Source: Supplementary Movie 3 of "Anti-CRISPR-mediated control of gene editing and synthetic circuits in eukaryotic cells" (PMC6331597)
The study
The authors test phage anti-CRISPR proteins (Acrs), which can block Cas9 or dCas9, as tools for controlling gene editing and gene regulation in human and yeast cells, including small synthetic gene circuits.

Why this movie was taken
It is one of three live-cell movies comparing circuits in HEK293T reporter cells (GFP activation alone, constitutive Acr, and this one). Here the circuit is an incoherent feedforward loop: the activator VPR-dCas9 drives both the GFP reporter and the anti-CRISPR AcrIIA4. The sgRNA/Acr construct is stably integrated; the circuit is triggered by transient transfection of the VPR-dCas9 plasmid, and imaging starts immediately afterwards. Green is the GFP reporter. Blue is presumably BFP, which was also imaged; its exact role is not stated in the main text. Grey appears to be transmitted light. mCherry was recorded too, but whether it is shown is unsure. Yellow arrows are authors' manual marks on selected cells. Single panel; printed clock 0 to 72 h, 145 frames, about 0.5 h apart. Scale bar 100 µm.

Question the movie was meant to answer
How does GFP in individual cells change over time after transfection, and how do cells differ from one another?

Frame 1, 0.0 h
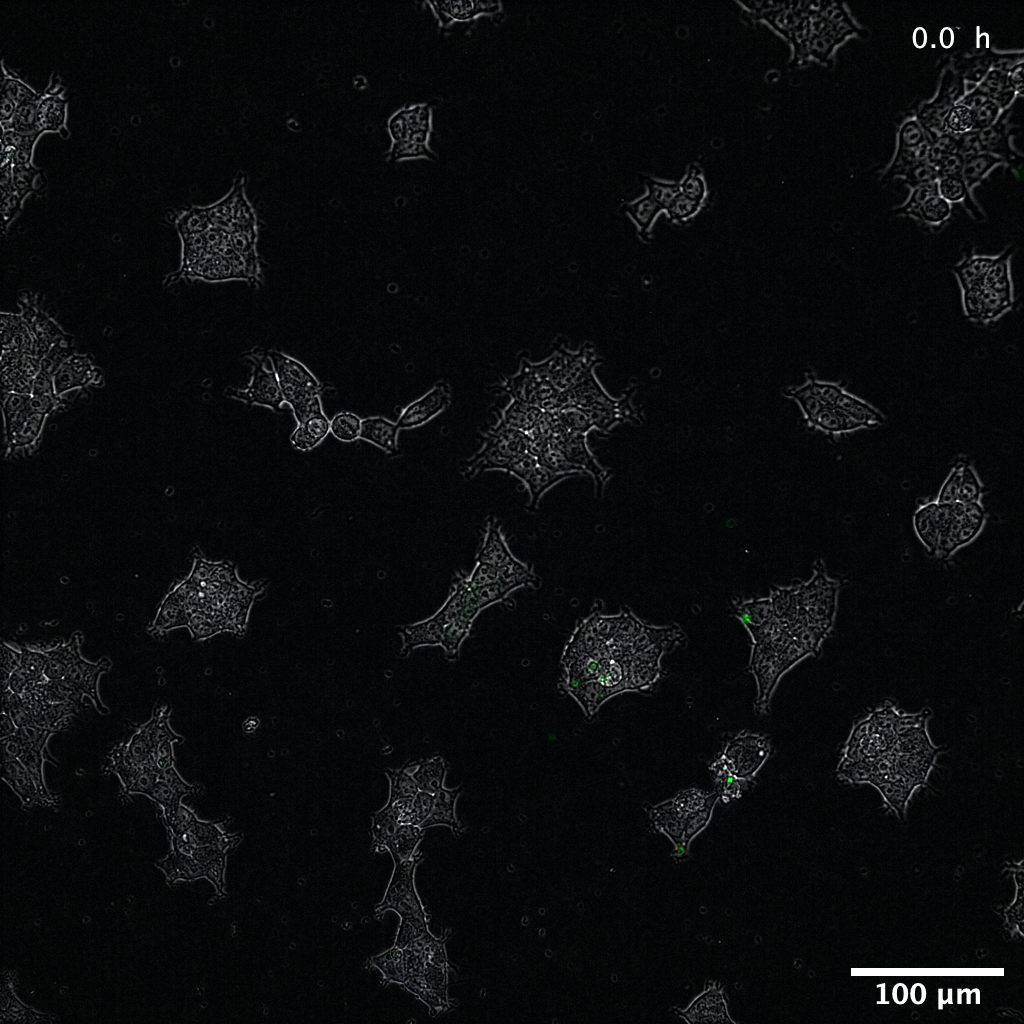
These HEK293T cells carry a stably integrated sgRNA/anti-CRISPR construct and a GFP reporter, and they have just been given a plasmid encoding VPR-dCas9. In a cell that takes up the plasmid and gets it into the nucleus, dCas9 should pair with the sgRNA and bring the VPR activation domains to the target promoters, switching on both GFP and AcrIIA4. From structural work, AcrIIA4 mimics DNA and occupies the PAM-binding site of guide-loaded Cas9, so the activator produces its own inhibitor. Because the inhibitor must first accumulate, this incoherent feedforward design could give a pulse of GFP or a capped level. GFP is long-lived, however, so the signal may fall mainly through dilution at division. Plasmid dose will probably differ widely between cells.

The circuit is still off: nearly all cells lack GFP signal, as expected before VPR-dCas9 has been made and GFP has been transcribed, translated and matured. The few bright specks are compact, and one lies in a granular, unhealthy-looking cell, so they are probably autofluorescent debris or vesicles rather than reporter output; a faint haze in one elongated cluster could be slight leak or background. The cells are attached in small, spread islands with thin protrusions and ample room to proliferate.

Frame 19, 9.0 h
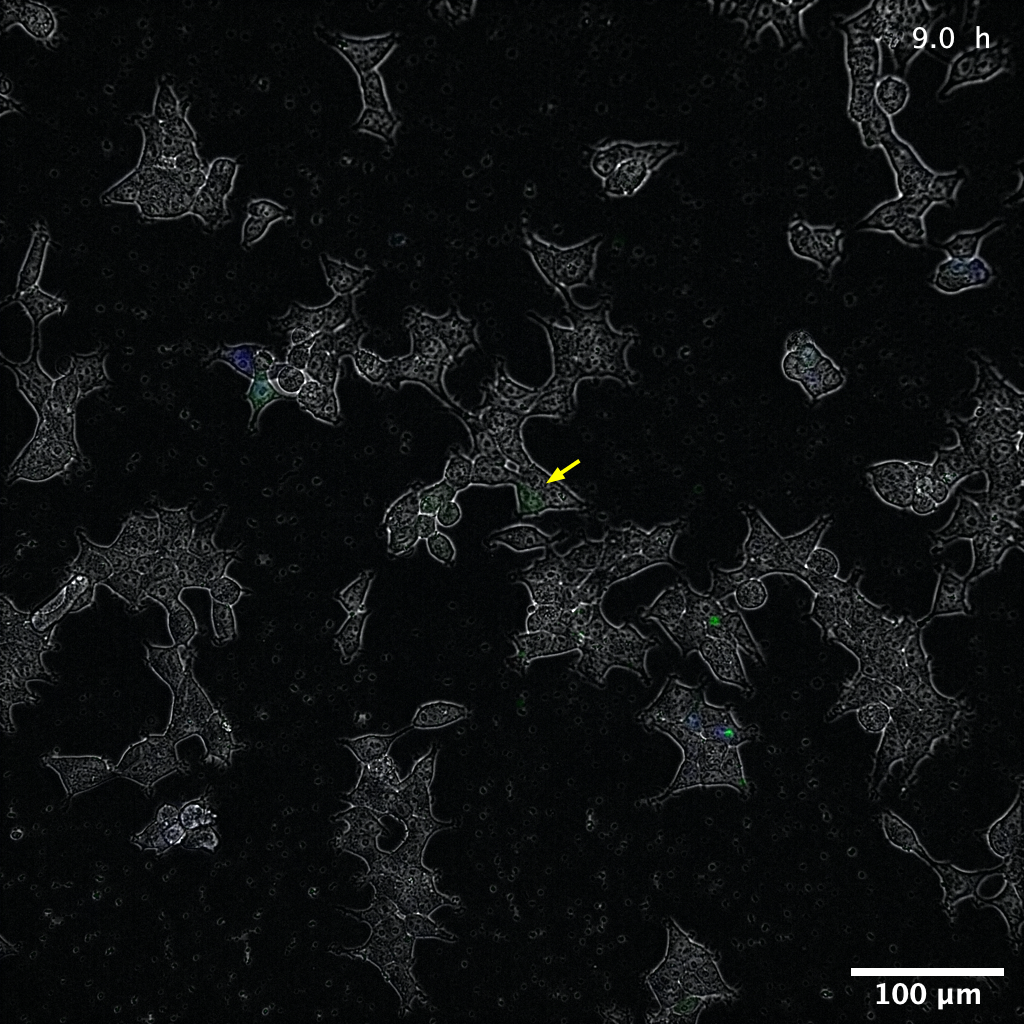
The circuit has begun to switch on, in only a few cells. The marked cell shows diffuse, cell-filling GFP by 7.5 h, slightly stronger at 9 h, as expected of newly made reporter rather than debris. The lag of about 7 h probably covers plasmid escape from endosomes, nuclear entry, synthesis of the large VPR-dCas9 protein, then GFP transcription, translation and maturation. AcrIIA4 should be building up alongside GFP, but nothing here yet shows repression.

The presumed BFP signal appears slightly earlier, faintly from about 6.5 h in two touching cells. By 9 h one of them has it with little GFP while its neighbour has both, so the cells already differ in timing or dose. In the authors' constitutive-Acr movie the same signal appears at about the same time although GFP stays off, so it most likely reports expression from the transfected DNA, not the induced circuit.

The faintly hazy cluster stays dim throughout, favouring leak or background, and the compact bright specks persist from the start, so they are not circuit output. Meanwhile cells round up, probably for mitosis, and islands spread and join, so proliferation is already diluting whatever they carry.

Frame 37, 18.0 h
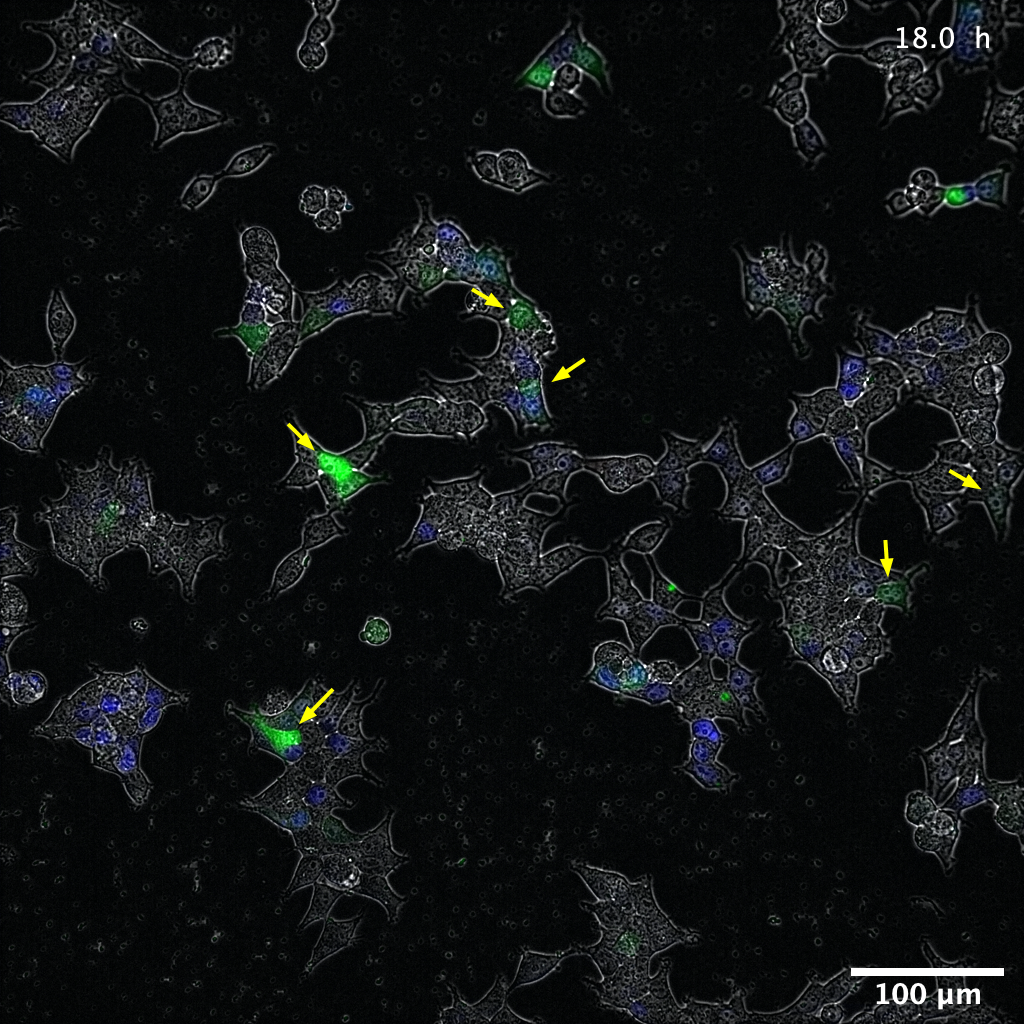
The circuit now produces asynchronous, very unequal outputs, with several GFP-positive cells still rising. The first marked cell stays dim through 18 h, even after rounding up near 13.5 h, probably to divide, while the cell marked at 12 h starts later and becomes very bright by 15 to 18 h. Another climbs from faint to bright between 15 and 18 h, and others only begin around 16.5 h. Unequal plasmid dose and nuclear-entry time probably explain most of this spread. The dim cell may be capped by AcrIIA4, but low dose or dilution would look similar; no clear pulse has ended yet.

The brightest cell arises inside the hazy cluster, but its GFP rises steeply only from 12 h. The haze was there at 0 h, before any activator could act, so it still fits leak or background.

Presumed BFP has spread to many cells, mostly concentrated over nuclei, often with little GFP. The authors' constitutive-Acr movie shows the same nuclear signal spreading at a similar time with GFP almost absent, so BFP probably marks transfected cells. If so, many cells here received the DNA yet make little reporter, as expected if AcrIIA4 limits activation early; poor activator expression in those cells is the alternative.

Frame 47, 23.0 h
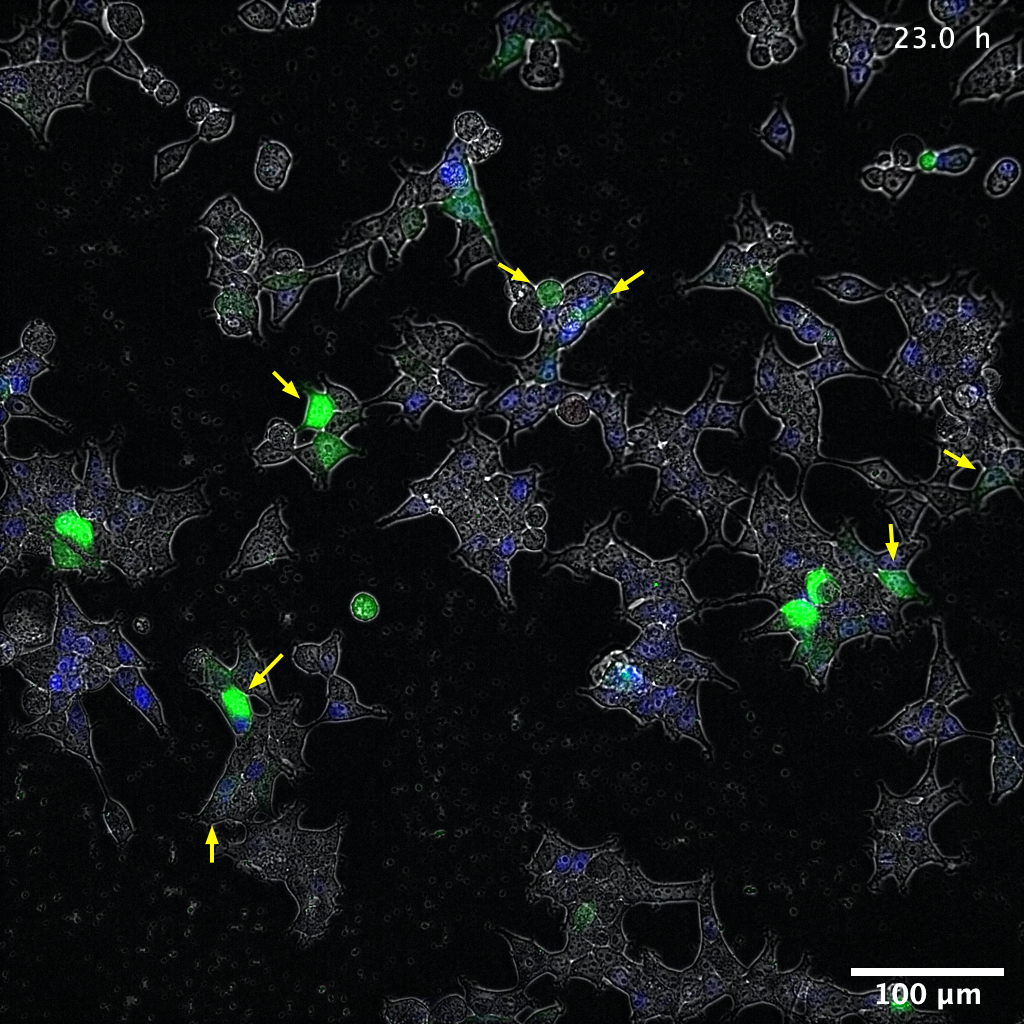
The circuit is still igniting in new cells, now abruptly in some. In the large island to the left, a cell barely positive at 18 h climbs steadily to strong GFP by 21.5 to 23 h, with a dimmer neighbour rising behind it. Two cells in the right-hand island also become very bright, mostly from 20.5 h. Late, steep onset probably reflects delayed plasmid entry at high dose, with activation outrunning AcrIIA4 so far.

The two brightest marked cells remain intense, but the display is saturated there, so a plateau cannot be told from a continued rise. Beside one, a much dimmer cell persists; sisters should inherit similar GFP, so it is probably a separately transfected cell.

Other marked cells stay modest, and one rounds up by 23 h, probably for mitosis. This fits capped or low-dose expression, though a pair near the upper edge seems to dim, perhaps through spreading or dilution. A cluster carrying both signals turns granular and blebbed, probably dying.

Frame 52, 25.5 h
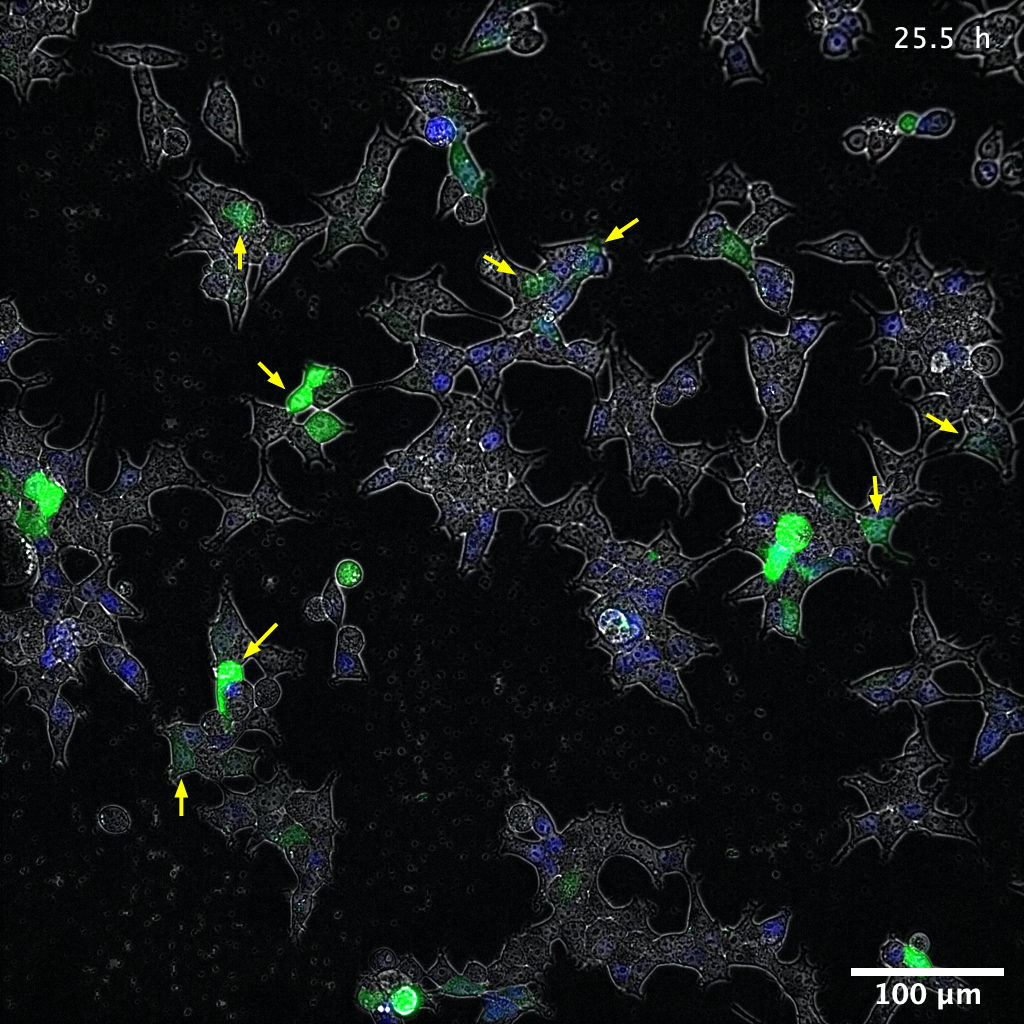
The circuit's GFP output is now being divided between daughters while activation continues elsewhere. The brightest marked cell in the small upper-left island rounds up at 24 h, elongates, and by 25 to 25.5 h has become two joined, GFP-filled cells. Both remain saturated, so the expected halving cannot be seen. One very bright cell in the right-hand island also rounds up, probably entering mitosis, while the modest marked cell that was round at 23 h has flattened again, perhaps after dividing.

A newly marked cell in the upper-left cluster rises gradually from 23.5 h, and a faint one appears in the island near the lower left, so onset is still staggered. Bright cells at the bottom edge enter as the field shifts and are not new ignitions.

The marked cell at the right-hand island's edge dims after 24 h without visible division. That could be reduced synthesis under AcrIIA4 plus GFP turnover, but spreading or focus could also explain it. The granular cluster has rounded into blebbed, vesicle-like bodies, strengthening the reading of death.

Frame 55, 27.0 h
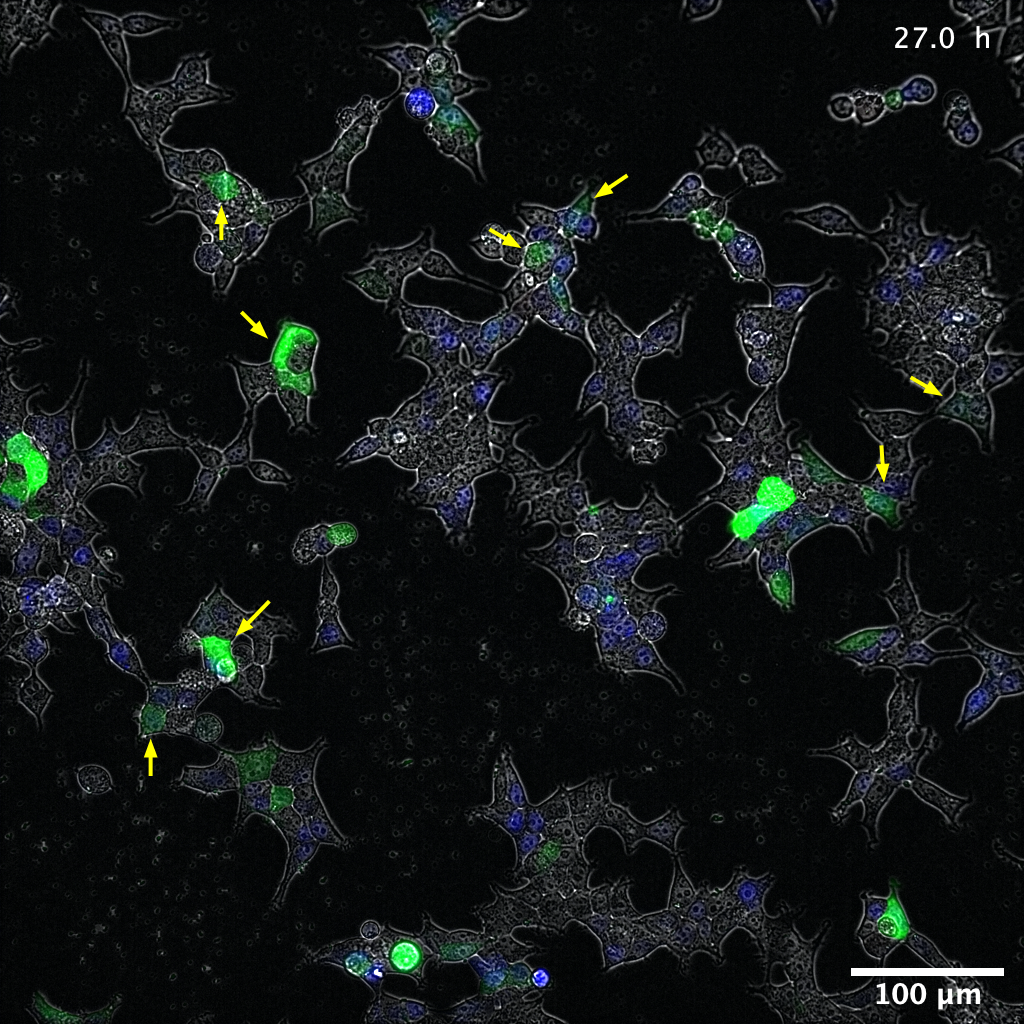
The circuit is still switching on in new cells, while proliferation splits the GFP already made. An elongated cell beyond the right-hand island turns from barely to clearly GFP-positive by 27 h, and in the island near the lower left a second cell brightens beside the faint one. These onsets, more than a day after transfection, are gradual and modest, consistent with a low plasmid dose or early AcrIIA4 capping.

In the small upper-left island, the dimmer neighbour rounds at 26 h and is two GFP-positive daughters by 26.5 h, while the two bright daughters above it flatten into a crescent around a GFP-poor cell. A moderate, unmarked cell near the upper edge rounds at 26.5 h and by 27 h is two smaller, blebbing GFP-positive bodies, probably daughters in cytokinesis. Daughters stay about as bright as the parent, as expected when division shares GFP and volume together; dilution comes with later growth. The saturated cell in the right-hand island is still rounded, so its mitosis is delayed or unproven.

One marked cell is clearly past its peak. The cell at the right-hand island's edge is about 40% dimmer than at 23 h, without visible division and while keeping its presumed BFP. That favours AcrIIA4-limited synthesis over loss of the transfected DNA, although spreading may contribute.

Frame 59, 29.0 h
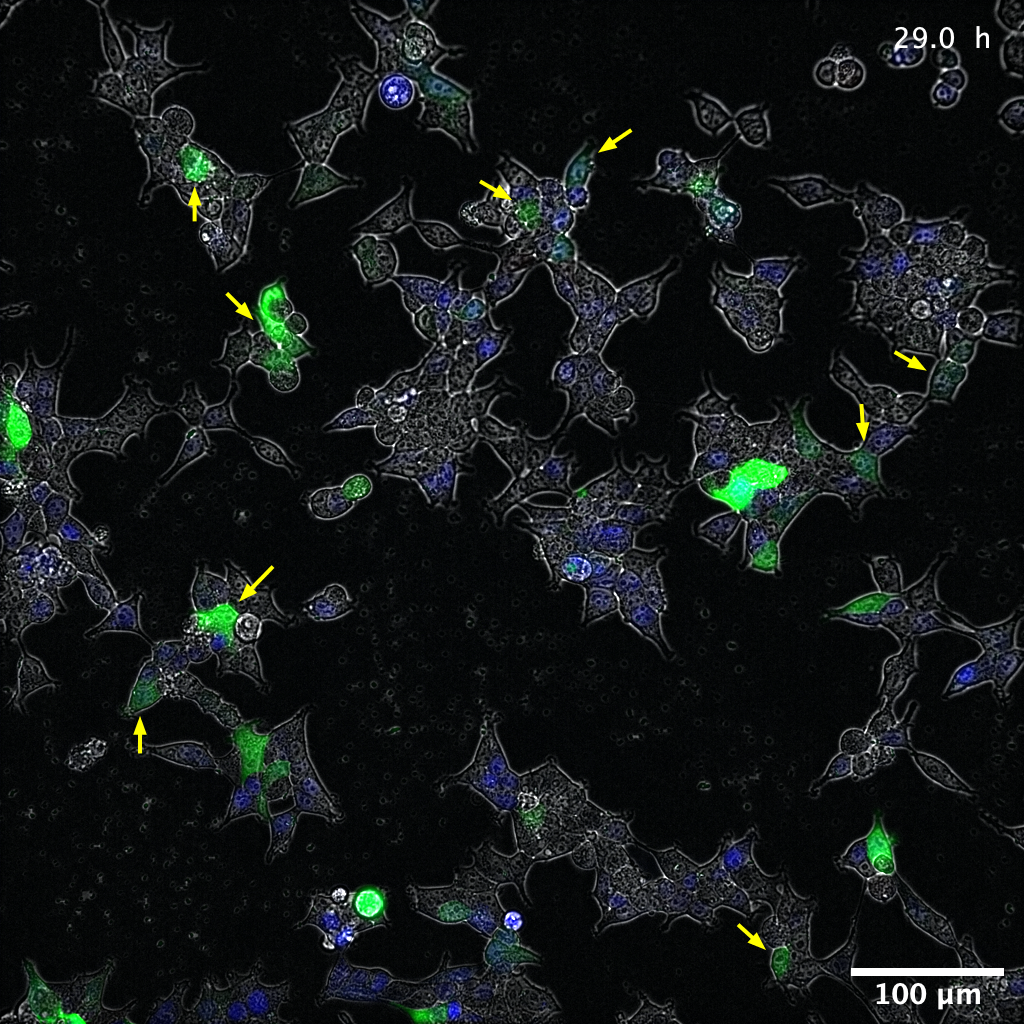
The circuit shows a balance of late activation and levelling-off, rather than a shared pulse. In the island near the lower left, one GFP-positive cell keeps climbing to clearly brighter output by 29 h, and the marked cell in the upper-left cluster also brightens. A newly marked cell near the lower right stays modest. In contrast, the marked cell at the right-hand island's edge fades a little further without visible division, to about half its earlier peak. That would fit AcrIIA4 limiting synthesis while growth dilutes GFP, but shape and focus could still contribute.

Beneath the far-right island, the marked cell keeps its dim GFP while its equally dim neighbour rounds at 28 h and becomes two small bodies at 28.5 h, probably daughters sharing the parent's reporter. The saturated rounded cell flattens against its bright neighbour without a visible split, so mitosis remains unproven.

The daughters near the upper edge stay GFP-positive but compact and granular among blebbing neighbours, so stress there is possible.

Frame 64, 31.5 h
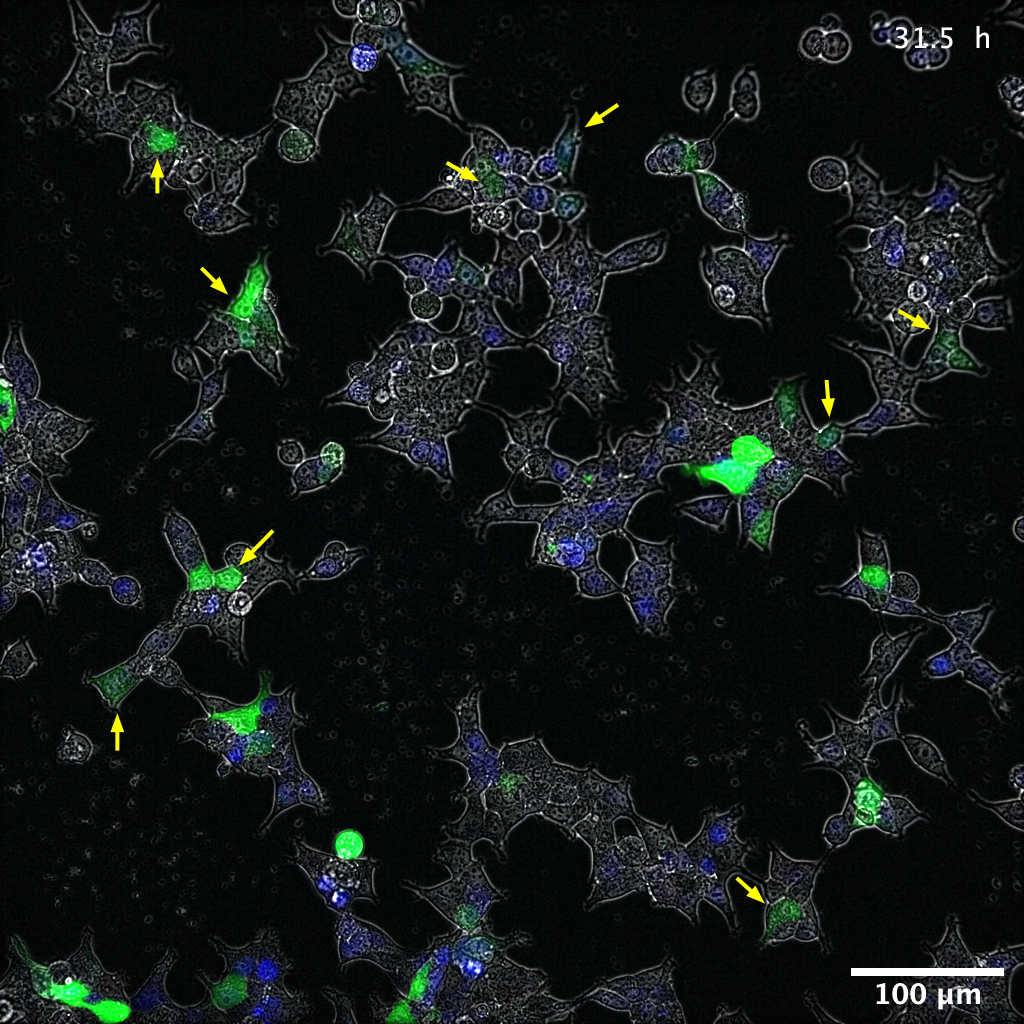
The circuit's GFP is now clearly being partitioned by division. The bright marked cell in the lower-left island compacts by 30.5 h, and by 31 h two adjacent cells of similar brightness take its place, still joined side by side at 31.5 h. The marked cell beneath the far-right island likewise rounds at 29.5 h and is two dim cells at 30 h. Each daughter should inherit reporter, AcrIIA4 and activator; division shares them without lowering concentration much, and later growth dilutes what is not replaced.

In the island below the lower-left one, the climbing cell reaches strong GFP by 31.5 h, so activation there still outpaces any AcrIIA4 brake, though contraction adds some brightness. The elongated cell beyond the right-hand island also looks brighter, but mainly as it compacts. The marked cell in the upper central island instead fades to a weak, diffuse signal, consistent with reduced synthesis plus turnover, or with spreading and focus.

The GFP-positive daughters near the upper edge have flattened and spread again, so they recovered after division.

